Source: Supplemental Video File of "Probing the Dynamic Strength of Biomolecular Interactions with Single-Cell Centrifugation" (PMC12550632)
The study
The authors built a small two-colour fluorescence microscope that spins inside a benchtop centrifuge, and use it to measure how strongly immune cells adhere to protein-coated surfaces or other cells, with the bispecific T-cell engager blinatumomab (binds CD3ε and CD19) as test case.

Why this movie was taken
It is the example recording of the cell-cell assay. Live Jurkat T cells (red) lie on a dense monolayer of Nalm6 B cells (blue) on a poly-lysine coverslip. Colours are false: each cell type carries its own dye (CFSE or CellTrace Far Red), and LED colours alternate between camera frames (4 frames/s). In the protocol the chamber is flipped so gravity pulls cells away from the surface, held about 2 min, then spun with force rising at about 4 pN/s. Top-left text is rotor speed (RPM); no clock or scale bar. If the full field is shown, it is about 700 µm wide. Engager dose and contact time for this movie are not stated.

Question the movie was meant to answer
How do the red cells and the blue monolayer each respond to the applied force over the run?

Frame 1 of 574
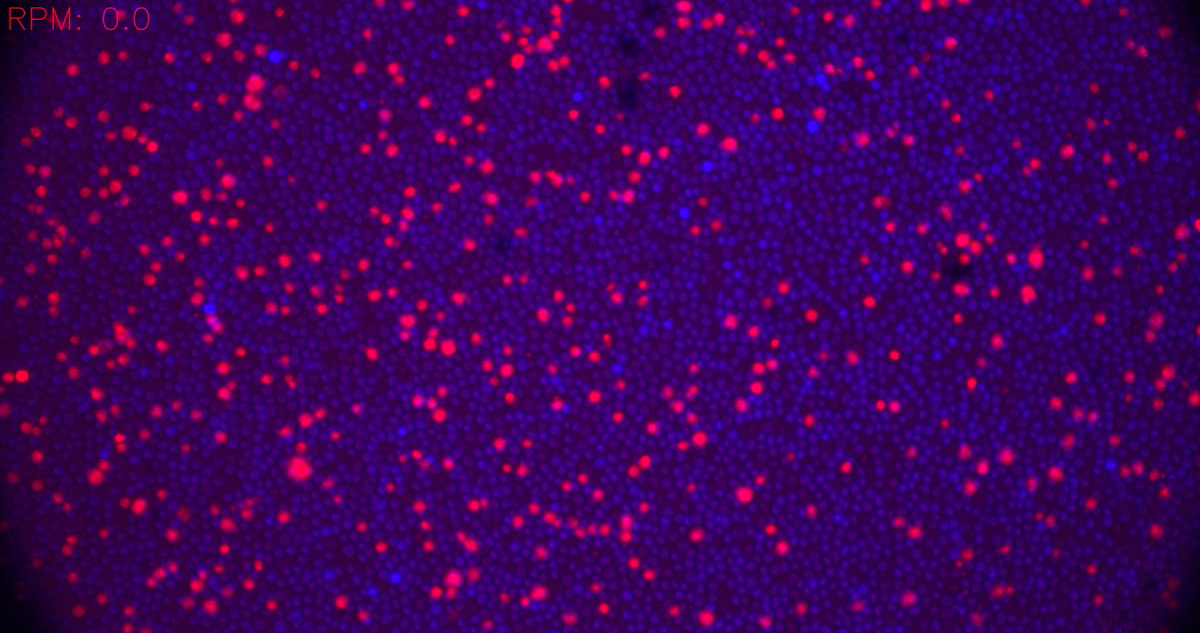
The system is a two-cell adhesion test: Jurkat T cells rest on a packed lawn of Nalm6 B-leukaemia cells, and force will be used to find which contacts hold. Poly-lysine, a polycation, grips the negatively charged Nalm6 surface over a broad footprint. Where blinatumomab is present, one arm binds CD3ε on the T cell and the other CD19 on the B cell, so each T cell is probably held by many such bridges plus weaker native adhesion. Known work shows this bridging can trigger T-cell signalling and synapse formation, which could strengthen contacts with time; nothing here reports that. Because the pull scales with each cell's volume and excess density, rising rotor speed should load every cell at once and test T–B contacts against B–glass anchorage.

At 0 RPM the rotor adds no load, and gravity acts on each cell with only about a piconewton or less. Several hundred T cells lie scattered singly and in small groups over a nearly continuous, rounded Nalm6 layer with few gaps. Some T cells look blurred, so they may sit higher, on neighbours. The frame cannot show whether the chamber has been flipped, so their presence does not yet prove adhesion.

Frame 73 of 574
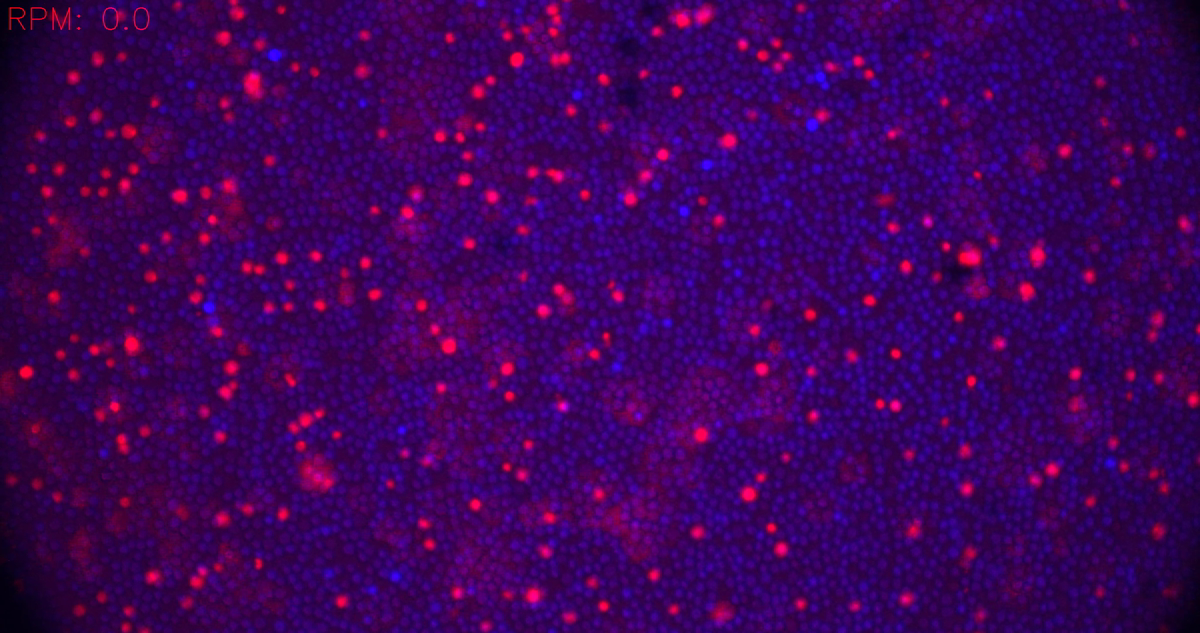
The T cells are sorting into bound and unbound under gravity alone, so the chamber must now be flipped, settling the earlier doubt. The rotor still reads 0 RPM, yet roughly half of the T cells (about 515 sharp at the start, about 270 now) lose their sharp outline. Each swells into a faint, widening halo, as expected for a cell sinking out of focus; lysis would not so readily explain whole cells blurring gradually.

A pull of about a piconewton or less should barely load even one specific bond, so the cells that leave probably had no engaged bridge to the lawn, or sat on other T cells. Almost none leave at first. The whole field then jolts slightly near frame 18, probably the flip itself; most departures follow within about 30 frames and are already slowing by the end. A string of T cells blurs almost together and the large clump starts to go late, suggesting T–T contacts can outlast attachment to the lawn.

Many neighbouring T cells stay sharp and in place, so they have some adhesion, specific or not. The Nalm6 lawn remains intact: its poly-lysine anchorage easily resists this load.

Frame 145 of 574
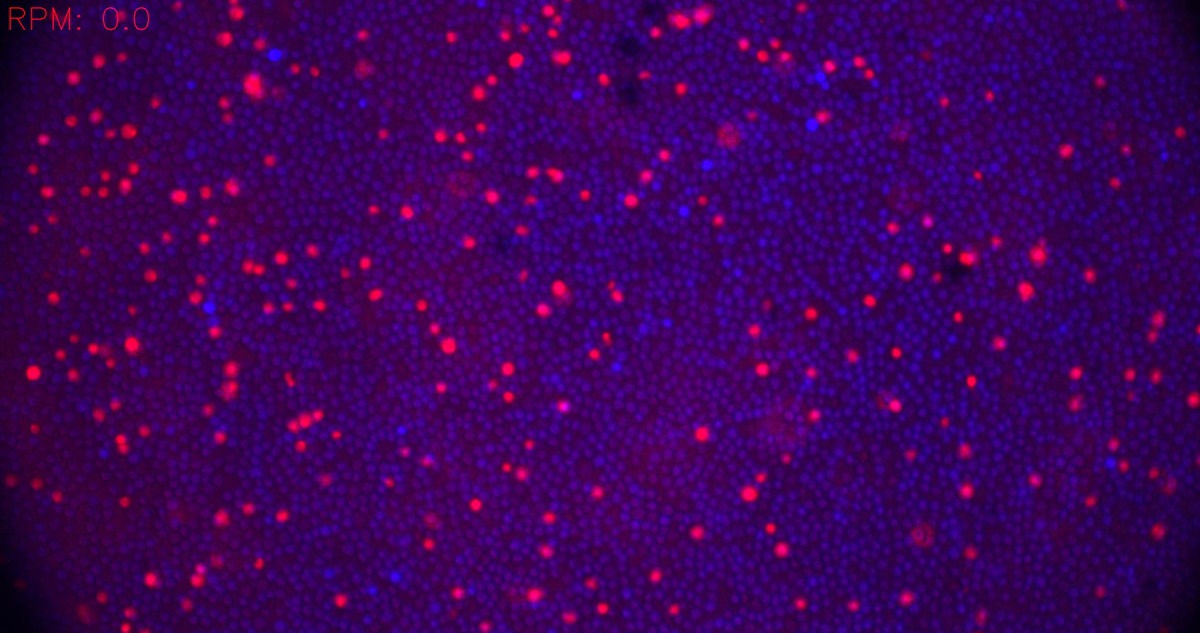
The gravity sort is nearly finished: T cells that had already let go sink far below the lawn, their halos widening and dissolving into a diffuse haze, while most T cells that were sharp before hold their places. At an unchanged 0 RPM, departures slow to about a tenth of the sharp cells, as expected once the unbound pool is exhausted.

The large clump has dropped away early in the interval, leaving a T cell behind that now blurs too, and another cluster thins to a sharp cell. This suggests that outer cells were held mainly by T–T contacts. A few previously sharp singles also let go late; probably a few weak bonds failed by thermal fluctuation under constant load. One large T cell creeps about half a cell width while staying in focus, perhaps rolling on a loose tether, though active crawling is possible.

The remaining T cells, roughly 250, are adherent to at least this load, but gravity cannot separate blinatumomab bridges from native adhesion. The Nalm6 lawn is unchanged.

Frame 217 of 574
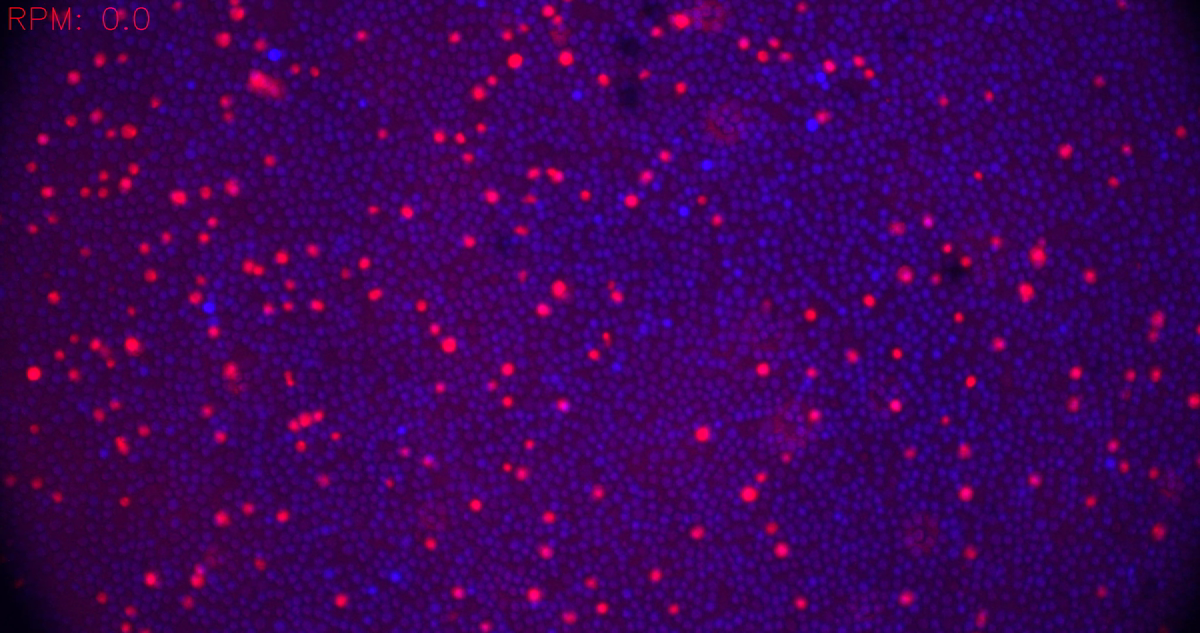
The T cells have almost finished sorting under gravity, and the remaining population is held at a load too small to strain most of its contacts. Rotor speed is still zero, and nearly all the sharp T cells keep their positions. Earlier escapees continue to sink, their halos fading into background.

The few new losses, about 5% of the sharp cells, include both touching and separate T cells. One member of a pair blurs away while its partner stays, and a bright doublet is reduced to a smaller, sharp cell. A large T-cell group holds for most of the interval, then stretches sideways and blurs late, as if part of it were peeling off a remaining anchor. These cases fit the earlier idea that some outer cells hang on T–T contacts. More than half of the losses, however, are T cells not touching another, fitting occasional thermal rupture of a weak, few-bond attachment.

Such slow attrition gives a baseline for judging force-driven detachment. The Nalm6 lawn shows no clear loss, so its anchorage has yet to be tested.

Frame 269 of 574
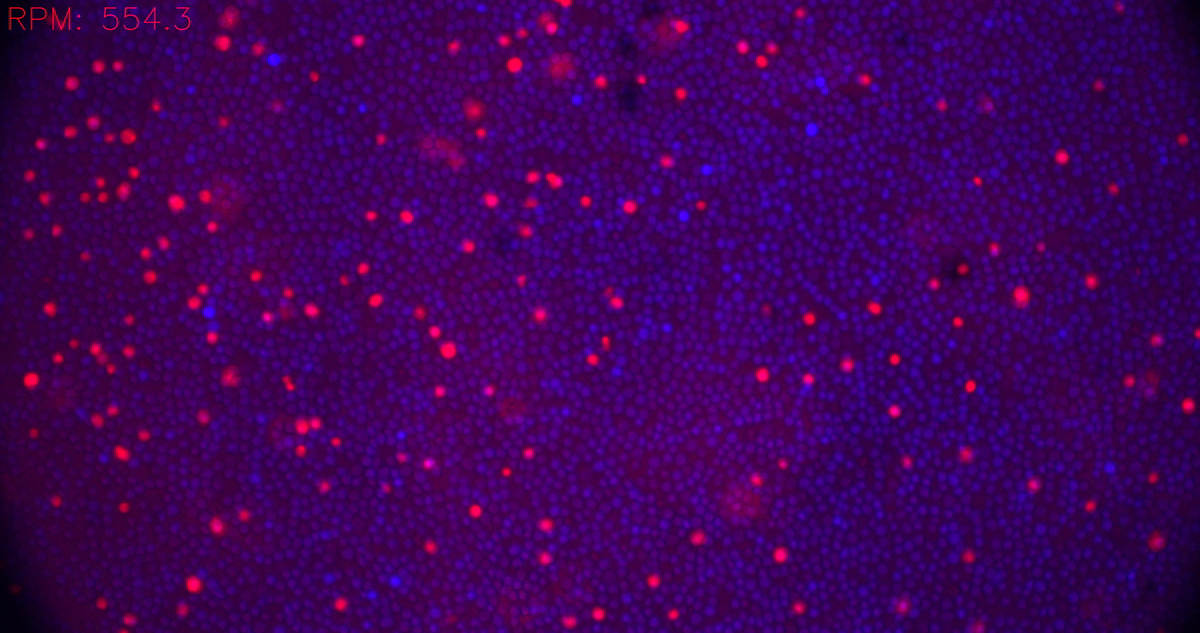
Centrifugal load is now breaking T-cell attachments that gravity could not. While the rotor is at rest, the adherent T cells barely change, and at 169 RPM nearly all still hold. By 554 RPM roughly a third have blurred or vanished from focus. Load scales with the square of speed, so it rose about tenfold between those readings, to perhaps 10-20 pN per cell. That is only enough to strain a few bonds, so the lost cells probably had few bridges or native contacts alone, but detachment cannot tell these apart.

The T-cell group described earlier as peeling stayed anchored until the spin, then left as a unit, drifting sideways as it sank. Its T-T contacts outlasted its hold on the lawn. Elsewhere, neighbours part: one T cell goes while another beside it stays sharp, so adhesion varies from cell to cell. The Nalm6 lawn shows no clear loss, so detachment is probably occurring at T-B contacts rather than B-glass anchorage.

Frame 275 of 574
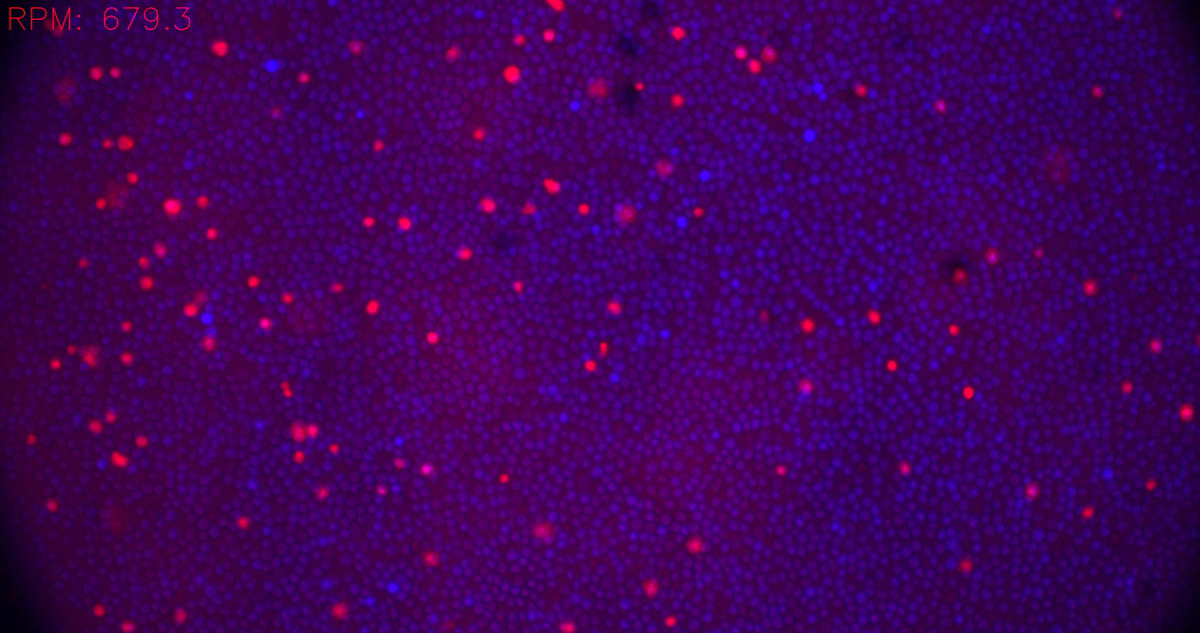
T-cell attachments are now failing quickly and asynchronously: roughly a third of the T cells still sharp at 554 RPM have gone by 679 RPM. Load rises only about 1.5-fold, to perhaps 15-30 pN per cell, so many contacts must have strengths within this narrow range. This is probably a few stressed bonds per cell, whether blinatumomab bridges or native adhesion.

Many freed T cells pass from sharp to a faint halo and out of view within two or three frames, far faster than under gravity, as expected when the same force that breaks the contact also drives sinking. A few lift more slowly: one already blurred T cell lingers before its halo widens, perhaps paying out a membrane tether.

Several large T cells leave while small ones stay, consistent with pull scaling with volume, yet some large ones hold, so adhesion strength also differs. The Nalm6 lawn remains intact, so T–B contacts are still the weaker link.

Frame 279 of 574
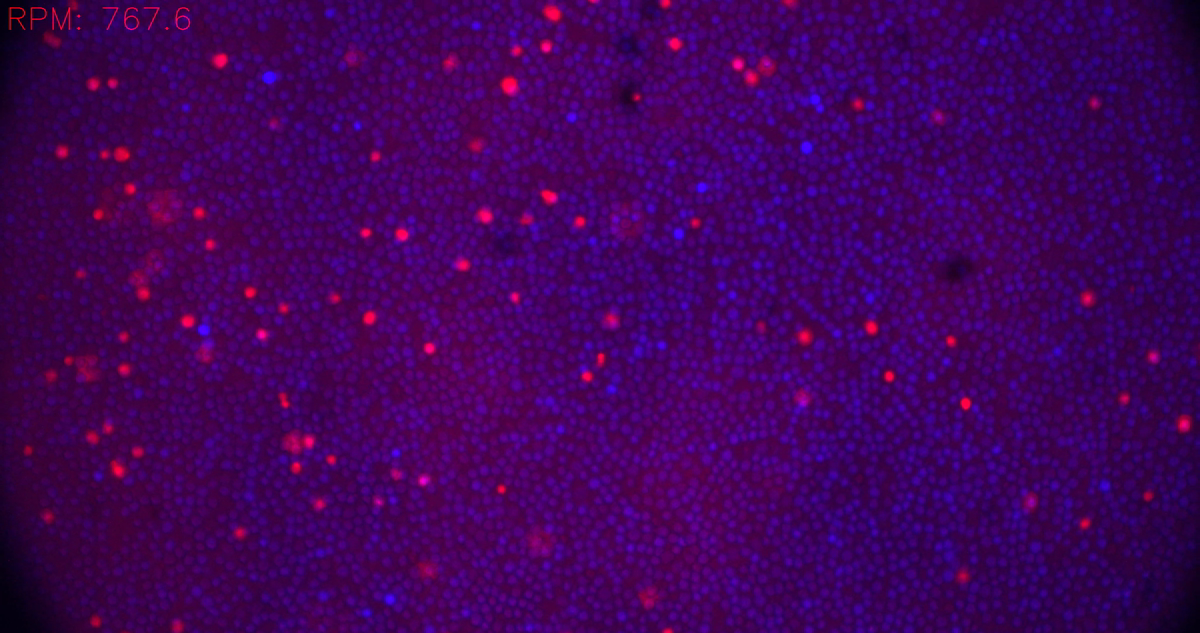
T–B contacts keep failing one cell at a time as rotor speed reaches 768 RPM: load rises only about 1.3-fold, to perhaps 20–40 pN, and about another sixth of the T cells go. The losses include small, dim T cells as well as large ones, so volume alone does not decide who leaves.

Two exits are visible. Some sharp T cells vanish between one frame and the next. Others, including a large bright cell and members of small groups, swell into halos that linger for several frames. A free cell at this load should sink faster than 100 µm per second, so the lingering cells are probably held by extruded membrane tethers, which in neutrophils need about 35–45 pN to extrude (PMC8230032), close to the load here. This strengthens the earlier tether idea and suggests that some two-to-three-frame halos were also restrained cells, not free fall.

The Nalm6 layer stays whole. It shifts together with the T cells past dark patches that stay fixed, so that shift is apparatus movement, not migration, and the patches are probably optical shadows rather than gaps in the lawn.

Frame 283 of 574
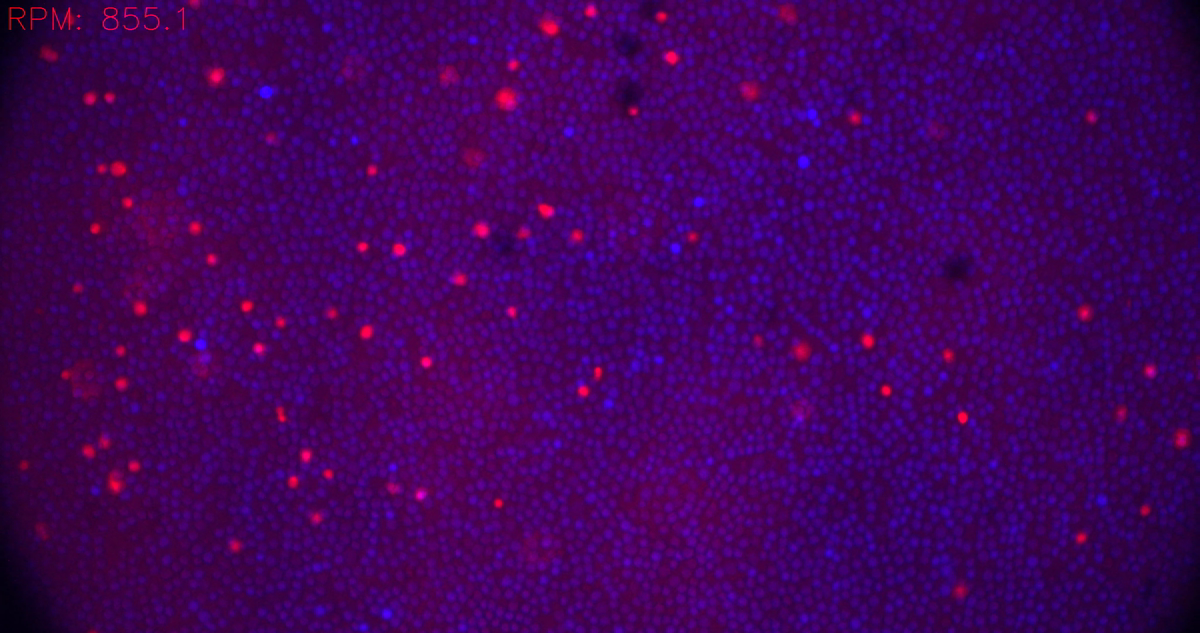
T–B contacts keep breaking singly as load rises about another quarter, to perhaps 25–50 pN per cell, with roughly another sixth of the focused T cells lost. Several isolated T cells disappear within one frame, so once their last attachment fails, nothing detectable holds them back.

A three-cell T group comes apart in sequence: two members blur and leave while the third stays but softens, so each cell probably has its own hold on the lawn and the survivor may be lifting. Another T cell lingers as a halo beside a sharp neighbour, then vanishes without pulling that neighbour off. Other halos persist or fade slowly, consistent with tethered cells, though not proof of tethers.

The Nalm6 lawn shows no loss. It and the T cells again shift together past the fixed dark patches.

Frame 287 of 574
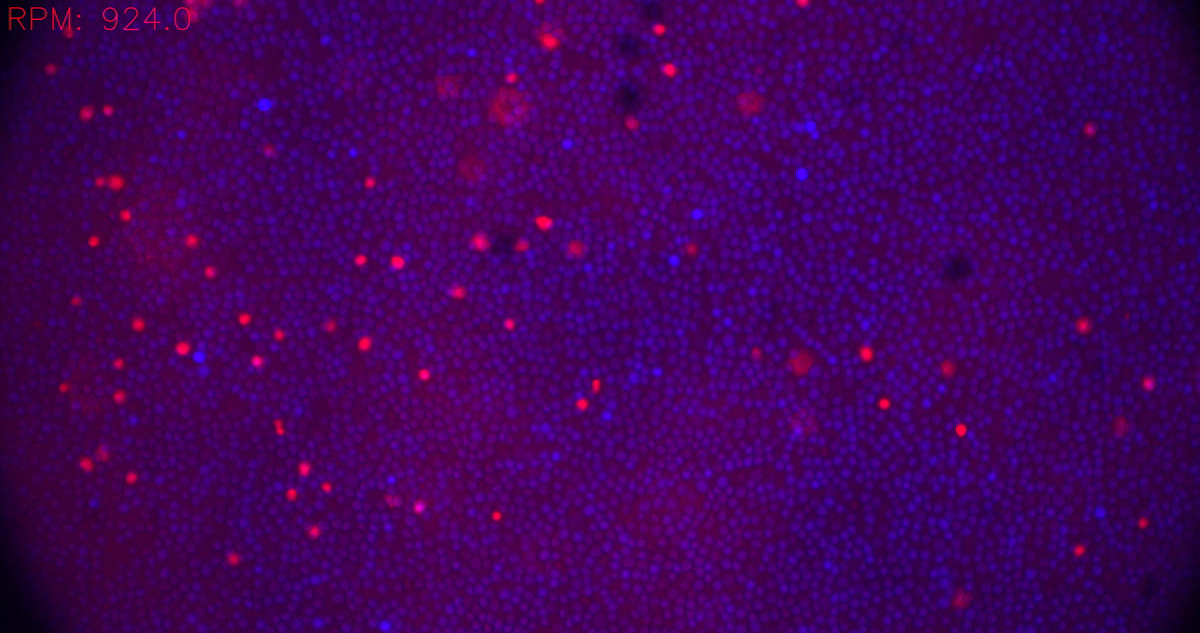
T–B contacts continue to fail singly as load rises by about a sixth, to perhaps 30–60 pN per cell, and roughly another tenth of the focused T cells go. Release still takes two forms. The large T cell in the small group near the lawn's edge is gone by the next frame while its neighbours stay put, so its hold gave way abruptly and independently of theirs.

Other T cells yield gradually. One bright cell swells into a halo over several frames before disappearing, and another large T cell widens steadily and is still visible at the end. A free cell should sink out of view much faster, so these cells are probably drawing out membrane tethers, though the tethers themselves are not visible. A few more T cells soften without leaving, perhaps as their contact zone peels down to a few bonds.

Many singles and close pairs remain sharp, so the survivors are increasingly the stronger-held fraction. The Nalm6 lawn again shows no clear loss.

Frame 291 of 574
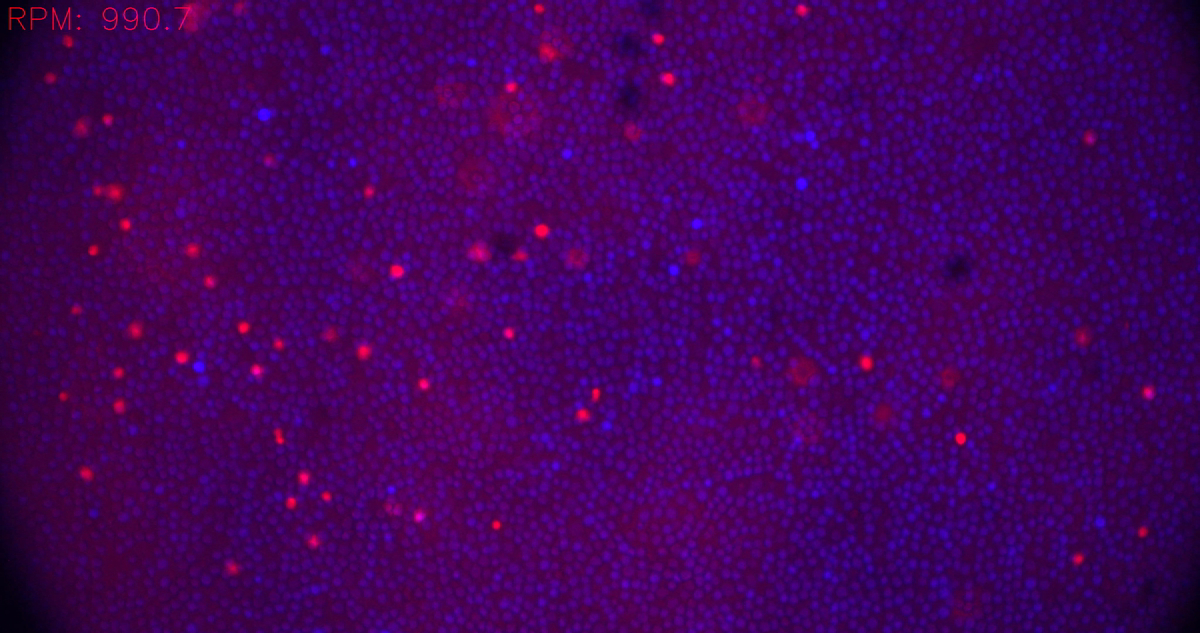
T–B contacts are still failing one cell at a time: about a tenth of the focused T cells are lost as load rises by about 15%, to perhaps 35–70 pN per cell. One T cell in a small group near the edge of the lit field is sharp in one frame and gone in the next, so it probably fell free. Two others stay sharp until the last step, then abruptly become halos, and a fourth blurs gradually throughout. An elongated bright T cell also turns round while staying in focus. It may have shed a small partner, or pivoted on a shrinking contact.

Several older halos beside the upper T cells widen only slightly and persist under the rising load, unlike free sinking. This fits membrane tethers, whose lipid flow would limit how fast the cell descends, so a lifted T cell may still be bound through intact molecular bridges. Loss of focus therefore need not mark final bond rupture. The Nalm6 lawn shows no clear loss.

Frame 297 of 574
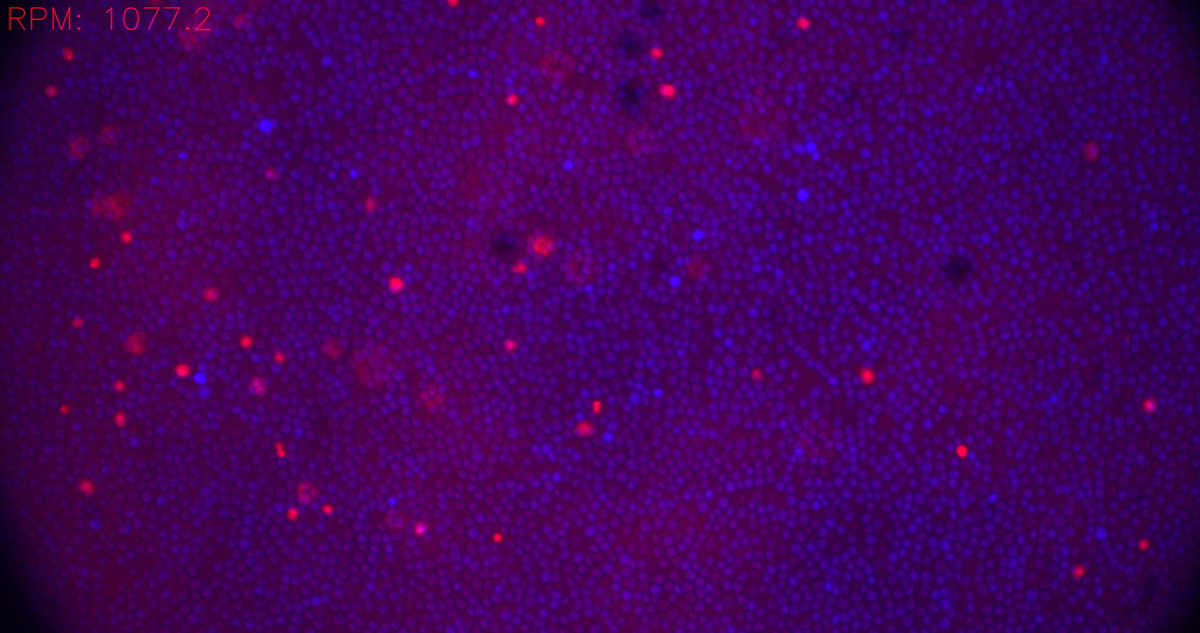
T-cell holds are giving way in two separable steps, lifting and then final release, as load rises about 18% to perhaps 40–80 pN per cell. Roughly a fifth of the focused T cells blur or leave, more than in the last interval. One T cell that had already lifted into a broad halo keeps its place for a frame, then vanishes in the next, as does a softened cell beside a shadow. Such slow lifting followed by sudden loss suits a membrane tether whose end bond or membrane finally fails, though the tether itself stays unseen.

The large bright T cell nearby stays sharp until the last step, then abruptly becomes a ring-like halo, while its small neighbour holds. Two other T cells swell over several frames, and other halos widen only slowly despite the higher load, so they are probably still restrained. The Nalm6 lawn shows no clear loss, so its poly-lysine anchorage still outlasts the failing T–B contacts.

